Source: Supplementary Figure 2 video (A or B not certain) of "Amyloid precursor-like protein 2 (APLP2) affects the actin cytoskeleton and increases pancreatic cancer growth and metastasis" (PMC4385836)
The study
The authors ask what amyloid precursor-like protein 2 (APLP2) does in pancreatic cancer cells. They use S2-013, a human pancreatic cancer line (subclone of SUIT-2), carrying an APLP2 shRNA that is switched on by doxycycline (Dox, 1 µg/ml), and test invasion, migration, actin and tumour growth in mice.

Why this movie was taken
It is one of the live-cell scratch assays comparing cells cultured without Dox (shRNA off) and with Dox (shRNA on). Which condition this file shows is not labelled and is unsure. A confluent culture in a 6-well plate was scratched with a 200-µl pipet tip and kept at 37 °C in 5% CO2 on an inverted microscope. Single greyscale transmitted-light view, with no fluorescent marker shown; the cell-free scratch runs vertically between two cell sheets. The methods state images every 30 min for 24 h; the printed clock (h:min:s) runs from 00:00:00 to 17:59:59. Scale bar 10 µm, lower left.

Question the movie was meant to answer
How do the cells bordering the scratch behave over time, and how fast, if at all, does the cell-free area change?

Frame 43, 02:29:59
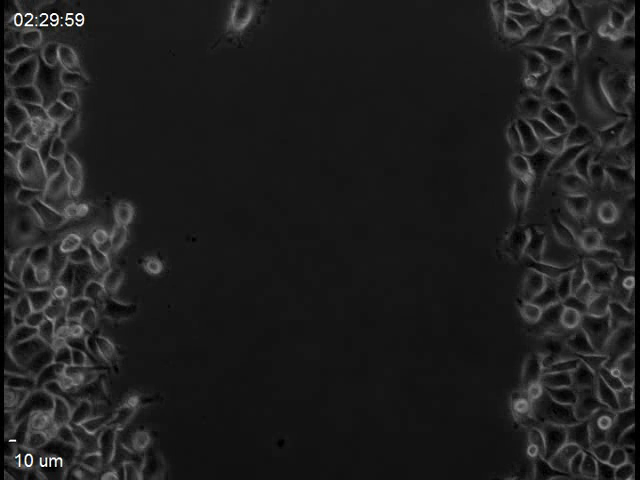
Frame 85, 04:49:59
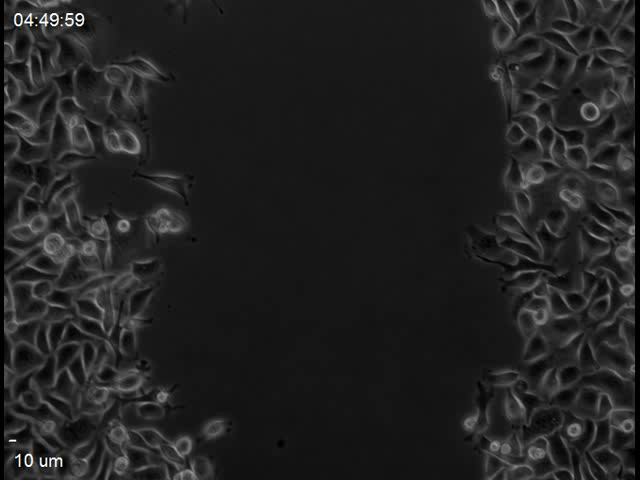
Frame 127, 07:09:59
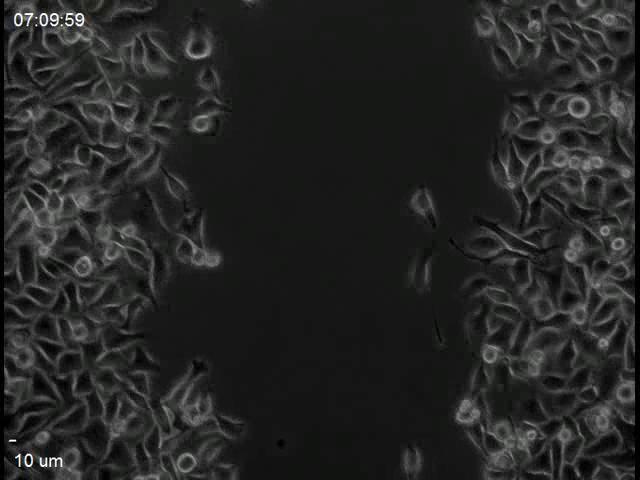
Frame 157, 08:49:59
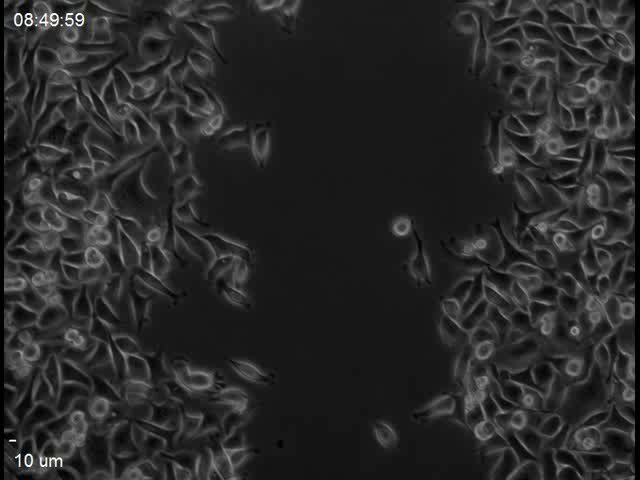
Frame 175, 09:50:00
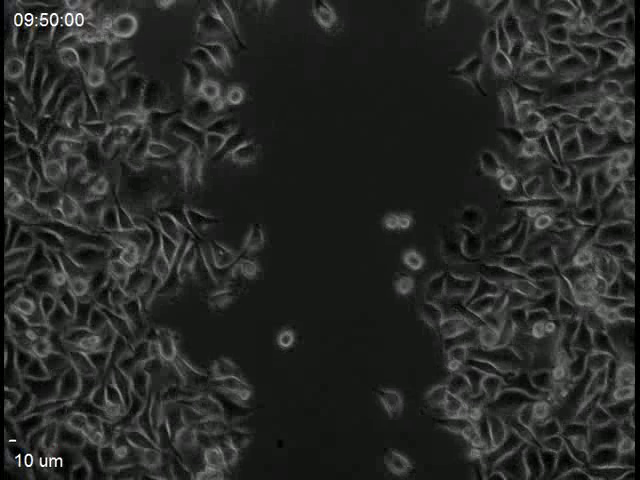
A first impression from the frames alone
The whole sheet seems to change from cobblestone to spindle-shaped cells, not only the border. Frames: until about 2-4 h, left-sheet cells are mostly compact polygons pressed border to border. By about 7-10 h, many cells well behind the front are also narrow, curved and elongated, and this persists to about 13 h. Established: epithelial layers can unjam, with a rise in cell shape index, and wounding or partial EMT can elongate cells. Inference: the scratch may trigger a wave of fluidisation that moves into the sheet, which would explain why interior cells flow inward and why leaders shed so easily. The notes treat shape cell by cell and do not describe this sheet-wide change. Simple stretching as density falls, or focus and compression changes, could also produce it.

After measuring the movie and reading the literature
No clear inward wave of cell lengthening
Cells behind the scratch look a little narrower after 7-10 hours, but their measured lengthening does not rise above its starting value, most of the left-hand cells then in view have come in from outside the picture, and no lengthening wave from the cut was detected.

The claim needed two tests that could not be run here: following the same cells, and an unscratched well. The cause of any shape change is therefore untested. What follows concerns two movies, one field each.

By eye the appearance is real but modest. With labels hidden, main-movie crops scored more slender at 7-10 h than before 2.5 h (3.4 against 2.25 of 5, four crops each). The dark cell bodies agree: median aspect ratio 1.84 before 4 h, 2.01 at 7-10 h, 1.91 at 10-13 h.

Cell outlines do not agree. More than 45 px from the gap the median is 1.65 in the first two hours, 1.56 at 2-7 h and 1.64 at 7-10 h, with little change in area. Only 3 of 9 late frames exceed the 0-2 h value; 6 of 9 exceed the 0-4 h value. The method responds to an artificial stretch here, but barely in the other movie, so only a large interior change is disfavoured. I withdraw an earlier statement that border cells clearly elongate: it held in a small strip subset, but the whole-field border is nearly flat in main, 1.58 to 1.67.

The left sheet is shallow at the start and streams inward. Traced backwards, only 10 of 60 points in the left strip at 10 h began inside the frame. These are tissue points rather than tracked cells, and tracing errors accumulate. Early and late views therefore mostly show different cells.

No ordered inward wave appears in shape by distance and time in main. Left-strip motion is fast from the start, although right-strip motion does rise somewhat. Falling density is unlikely because area is flat; partial EMT has no marker here.

Evidence against my reading also comes from the second movie, which closes more slowly and is probably Dox-treated. Its interior ratio rises from 1.37 to 1.63 and its border from 1.51 to 1.75, while 39 of 60 points stay in frame. Inflow does not readily explain that, and the early interior sample is small (107 outlines). A mild real slimming remains a serious rival (25%).

The paper does not discuss scratch-sheet shape in the passages read, but Fig. 3C displays polygonal cells at 0 h and narrower cells later. Elongation spreading back from a wound and persisting is published for tumour sheets (PMC4109844). I conclude, at about 55%, that comparing different cells explains most of the main movie's appearance. The wave is not supported, and the kind of phenomenon is already known.

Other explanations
1. Mild genuine interior slimming, no wave (about 25%). For: eye scores, dark bodies, other movie. Against: outline AR in main does not exceed its 0-2 h value.

2. Inward wave of unjamming started by the scratch (about 8%). For: published in wounded tumour and MDCK sheets; other1 interior rises between 0-2 and 4-7 h. Against: main AR by distance and time has no ordered front (25-50 px: 1.53, 1.62, 1.56, 1.59, 1.64; 80-120 px: 1.65, 1.57, 1.60, 1.59, 1.65). Left-strip speed is highest in the first 9 h (3.4-3.8 px per 10 min), then falls to 2.3; the right rises from 2.26 to 2.95 by 9-12 h, which is weakly for delayed fluidity. Airway unjamming takes AR 1.6 to 2.3. The shallow early view limits this test.

3. Focus, blur or compression as the whole cause (about 6%). For: blocks in late frames. Against: blur and JPEG controls.

4. Stretching by falling density (about 3%). Against: flat area in main.

5. Partial EMT (about 3%). For: S2-013 has raised mesenchymal markers. No marker here; untested.

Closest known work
Nearest: PMC4109844 (opened): in HGF/SF-treated DA3 tumour sheets a wave of acceleration and stretching travels back from the wound; cells become larger and more elongated and keep that shape. Same as claimed: persistent elongation behind a wound. Differs: growth-factor stimulated, distance-resolved; here no ordered wave and no area gain in main. Left as new: only the cell line, with a mild change that is not established.
PMC7591531 (opened): MDCK cells elongate at the front by 4 h; shape changes propagate far back by 24 h. Differs: barrier lift, clear gradient.
PMC7542457 (opened): airway unjamming, AR 1.6 to 2.3, distinct from partial EMT; no wound.
PMC7949065 (opened): S2-013 mesenchymal markers; no scratch shape time course in passages read.
PMC7235313 and PMC13404738: search abstracts only, not opened.

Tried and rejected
Withdrawn on checking: my earlier statement that border cells elongate strongly. It rested on 57-99 outlines in the side strips and on the 2-4 h trough; the whole-field border is nearly flat in main. In the other movie the whole-field border does rise, 1.51 to 1.75.

Structure-tensor coherence uninformative: main left 0.41-0.46 without trend, right falls 0.48 to 0.42; other1 left rises 0.38 to 0.46. Dense optical flow and a first shape run gave no output; a first displacement run failed after its drift check. Stage drift rejected for main over the first 30 images: shift no more than 0.2 px. Not run: single-cell tracking, manual outlines, a second scorer.

